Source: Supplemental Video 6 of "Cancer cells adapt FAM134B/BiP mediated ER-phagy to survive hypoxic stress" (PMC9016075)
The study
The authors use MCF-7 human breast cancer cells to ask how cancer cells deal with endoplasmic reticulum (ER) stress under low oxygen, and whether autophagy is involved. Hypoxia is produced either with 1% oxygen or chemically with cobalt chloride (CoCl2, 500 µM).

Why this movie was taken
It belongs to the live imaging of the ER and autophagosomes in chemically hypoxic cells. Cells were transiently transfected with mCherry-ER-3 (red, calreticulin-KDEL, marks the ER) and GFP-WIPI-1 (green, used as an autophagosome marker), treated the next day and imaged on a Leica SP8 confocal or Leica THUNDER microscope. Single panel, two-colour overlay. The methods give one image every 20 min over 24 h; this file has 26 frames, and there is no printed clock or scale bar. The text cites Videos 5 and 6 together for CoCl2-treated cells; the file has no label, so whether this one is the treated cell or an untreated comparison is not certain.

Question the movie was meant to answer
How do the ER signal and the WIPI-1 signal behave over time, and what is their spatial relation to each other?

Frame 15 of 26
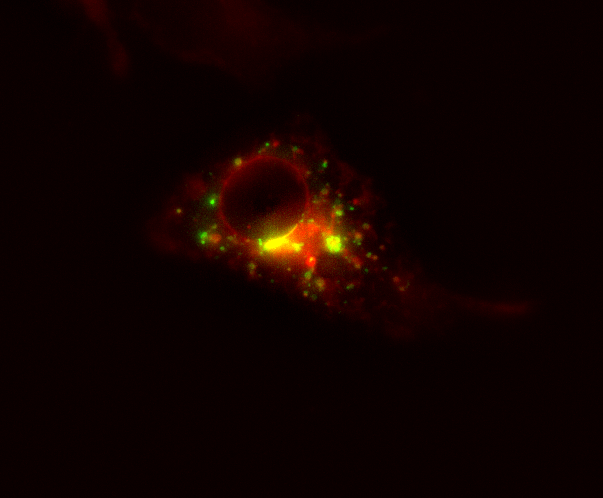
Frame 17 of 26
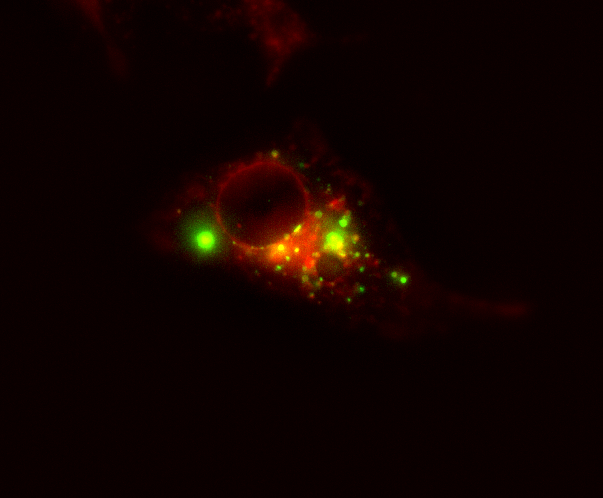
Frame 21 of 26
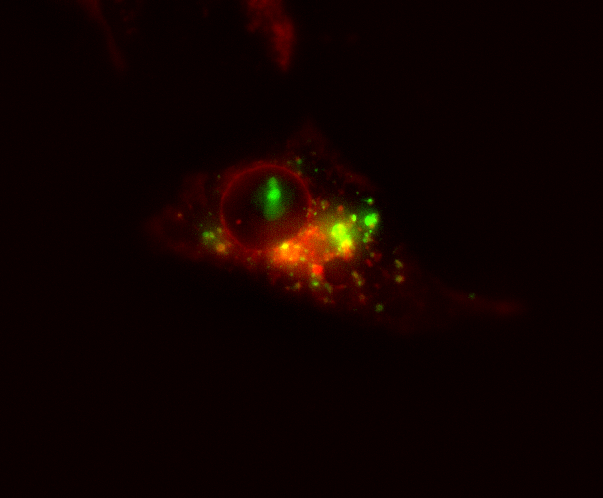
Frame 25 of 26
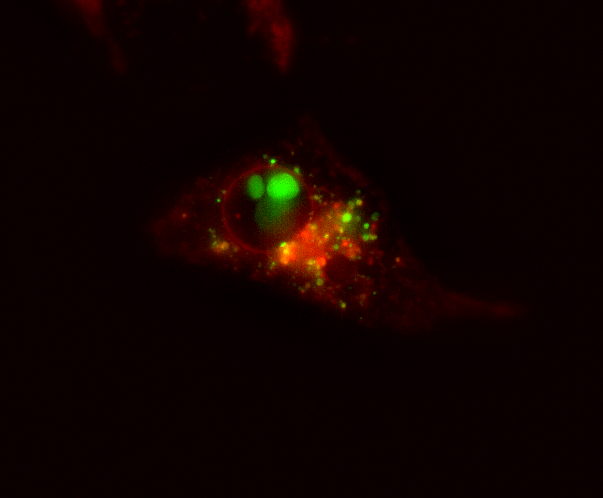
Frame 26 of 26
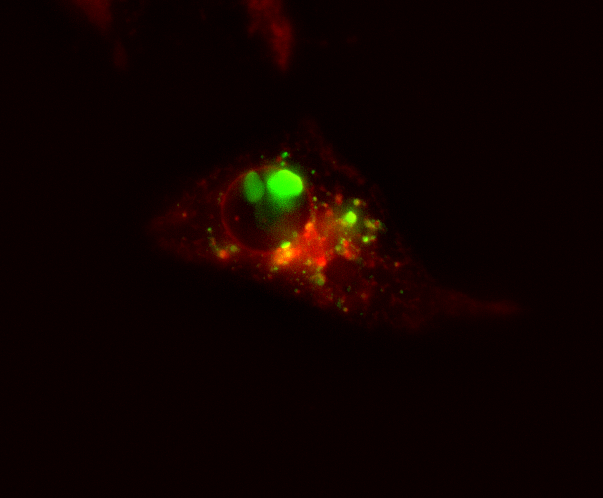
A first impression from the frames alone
Smooth, mCherry-poor WIPI-1 bodies grow from a point within the nuclear outline and become the brightest structures in the cell. Seen: a barely visible spot at frame 17 is clear at frame 18, becomes a lobed body by frames 20-23, and ends as a large, angular, evenly filled body. The nuclear rim stays round and in focus. Known: WIPI-1 normally marks small, transient PI3P membrane sites and is not expected to build micrometre-scale filled bodies. Inference: this looks like a condensate or protein inclusion, possibly in the nucleus or in a deep cytoplasmic pocket of the envelope. Overexpression is a likely contributor. A fluid-filled or cytoplasm-filled compartment above the nucleus is the main alternative.

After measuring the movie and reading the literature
Autophagy marker pools into large bodies over nucleus
In one of five breast cancer cells making a fluorescent autophagy protein, smooth, filled, ER-poor bodies grow across the nuclear area until about half of the cell's displayed green signal sits there, but one focal plane cannot tell whether they lie inside the nucleus or above or below it.

WIPI-1 is a lipid-binding protein that normally dots the sites where autophagosomes form. In this cell, and in 1 of 5 GFP-expressing cells over four movies, it does something more conspicuous. From a faint spot at frame 17 a green body within the nuclear outline grows from 33 px at frame 18 to 1431 px at frame 22 and resolves into smooth lobes, one of them saturated. The share of displayed green signal inside the outline rises from 0.13 to 0.53. The body is mCherry-poor, though some parts carry 5-15 units more red than matched places. The first reader's observation holds.

The decisive tests are missing: there is no depth series, DNA or lamin marker, photobleaching, GFP-alone control or treatment label. Location, material and cause therefore remain untested.

The late body is not alone. An earlier one appears at frames 6-8, and bright signal then spans the lower rim at frames 10-14. A third, plainly cytoplasmic, reaches 594 px at frame 16 and shrinks to puncta by frame 20. Dispersal is thus seen for 1 of 3 bodies, and not for the late one. Between frames 17 and 26 the signal inside the outline rises by about as much as the signal outside falls. The diffuse cytosolic pool had already reached black level by frame 13, so it is not a visible source; puncta and cytoplasmic bodies are the likelier one.

I favour, at about 50%, cytoplasmic assemblies lying over, under or pressed into the nucleus. Supporting this are the cytoplasmic counterpart, near-zero nuclear GFP beforehand, and green signal reaching beyond the rim at frame 26. Against it, the rim bounds the body through frame 25, blur of a saturated object could explain the 2-3 px overlap, and the late straight edge follows the rim as an enclosed body's would. An intranuclear inclusion (25%) and a surface bleb or ruffle (20%) both survive. Videos 5 and 8 show green ER-free objects outside the cells, and those in Video 8 are brighter than cytosol and persistent.

None of the other four GFP-expressing cells shows such a body in its nuclear outline; Video 9 has one growing cytoplasmic body. The parts of the paper read report only WIPI-1/ER colocalization, and Fig. 2b shows small puncta. Supplementary Fig. 2d-f was not viewed. Large GFP-WIPI-1 structures after transient expression are already described (PMC3543385). What remains new is the filled form and its time course in one overexpressing cell: a modest result, quite possibly an overexpression artefact.

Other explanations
(a) True intranuclear inclusion, about 25%. For: starts near the centre, bounded by the rim to frame 25, both sharp in one plane. Against: nuclear GFP is near the black level beforehand (median 0-3), though clipping could hide a weak pool; overlap with the rim at frame 26. (b) Bleb, ruffle or fragment on the cell surface, about 20%. For: Videos 5 and 8 have green, ER-free objects outside the cells, and those in Video 8 are brighter than cytosol (mean 100-176 against 58-77) and persist. Against: Video 5 objects are mostly of cytosol-like brightness (means mostly 49-98, cytosol 56-80) and change between frames; here the cytosol is dark while the body is saturated. Not excluded. (c) Passive cytosol-filled pocket, under 3%: cytosol at black level. (d) Swollen WIPI-1-coated endosome, macropinosome or autolysosome: part of the best reading; no persistent bright shell, only a crescent at frame 9. (e) Focus drift, display artefact or bleed-through, about 2%: the rim stays in focus and red does not copy the body.

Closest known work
Nearest opened: PMC3543385 (passages). Same: transient GFP-WIPI-1, with large elongated perinuclear, lasso-like and large circular structures in 31% of wild-type U2OS puncta classified after rapamycin. Differs: fixed cells and cytoplasmic structures; the passages read describe no filled bodies over the nucleus and no growth series. What is left as new is the filled form, the size and the time course in one cell. PMC9108610 (passages opened): WIPI1 S69 mutants give grossly enlarged LAMP1 compartments; same gene, but mutant and endolysosomal. Seen in search only: PMC9655878 (GFP-MxA condensates that dissolve and reform), PMC2593798 (huntingtin aggregates denting the nuclear envelope), PMC1995763 (intranuclear inclusions of fusion proteins), PMC10407718 (WIPI1-4 functions). Seven searches found no paper on filled micrometre-scale WIPI-1 bodies over or in the nucleus.

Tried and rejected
Withdrawn: my earlier statement that the late body drains the diffuse cytosol; that pool was at black level by frame 13. Withdrawn: reversibility as a general property; seen for 1 of 3 bodies. Edge widths as a test of depth: about 3-7 px for all bodies and failed on the last lobe, so uninformative. First segmentation returned nothing through a coding fault and was replaced. Automatic nuclear scan of Videos 5 and 8: no sustained body; components of 158 px (Video 5, frame 1) and 235 and 97 px (Video 8, frames 9-10) may be mask drift; it failed on Video 9, checked by eye. The faint red ring near the nuclear centre as a seeding site: test did not complete. Late brightening in Videos 8 and 9 goes with cell rounding and was not counted.

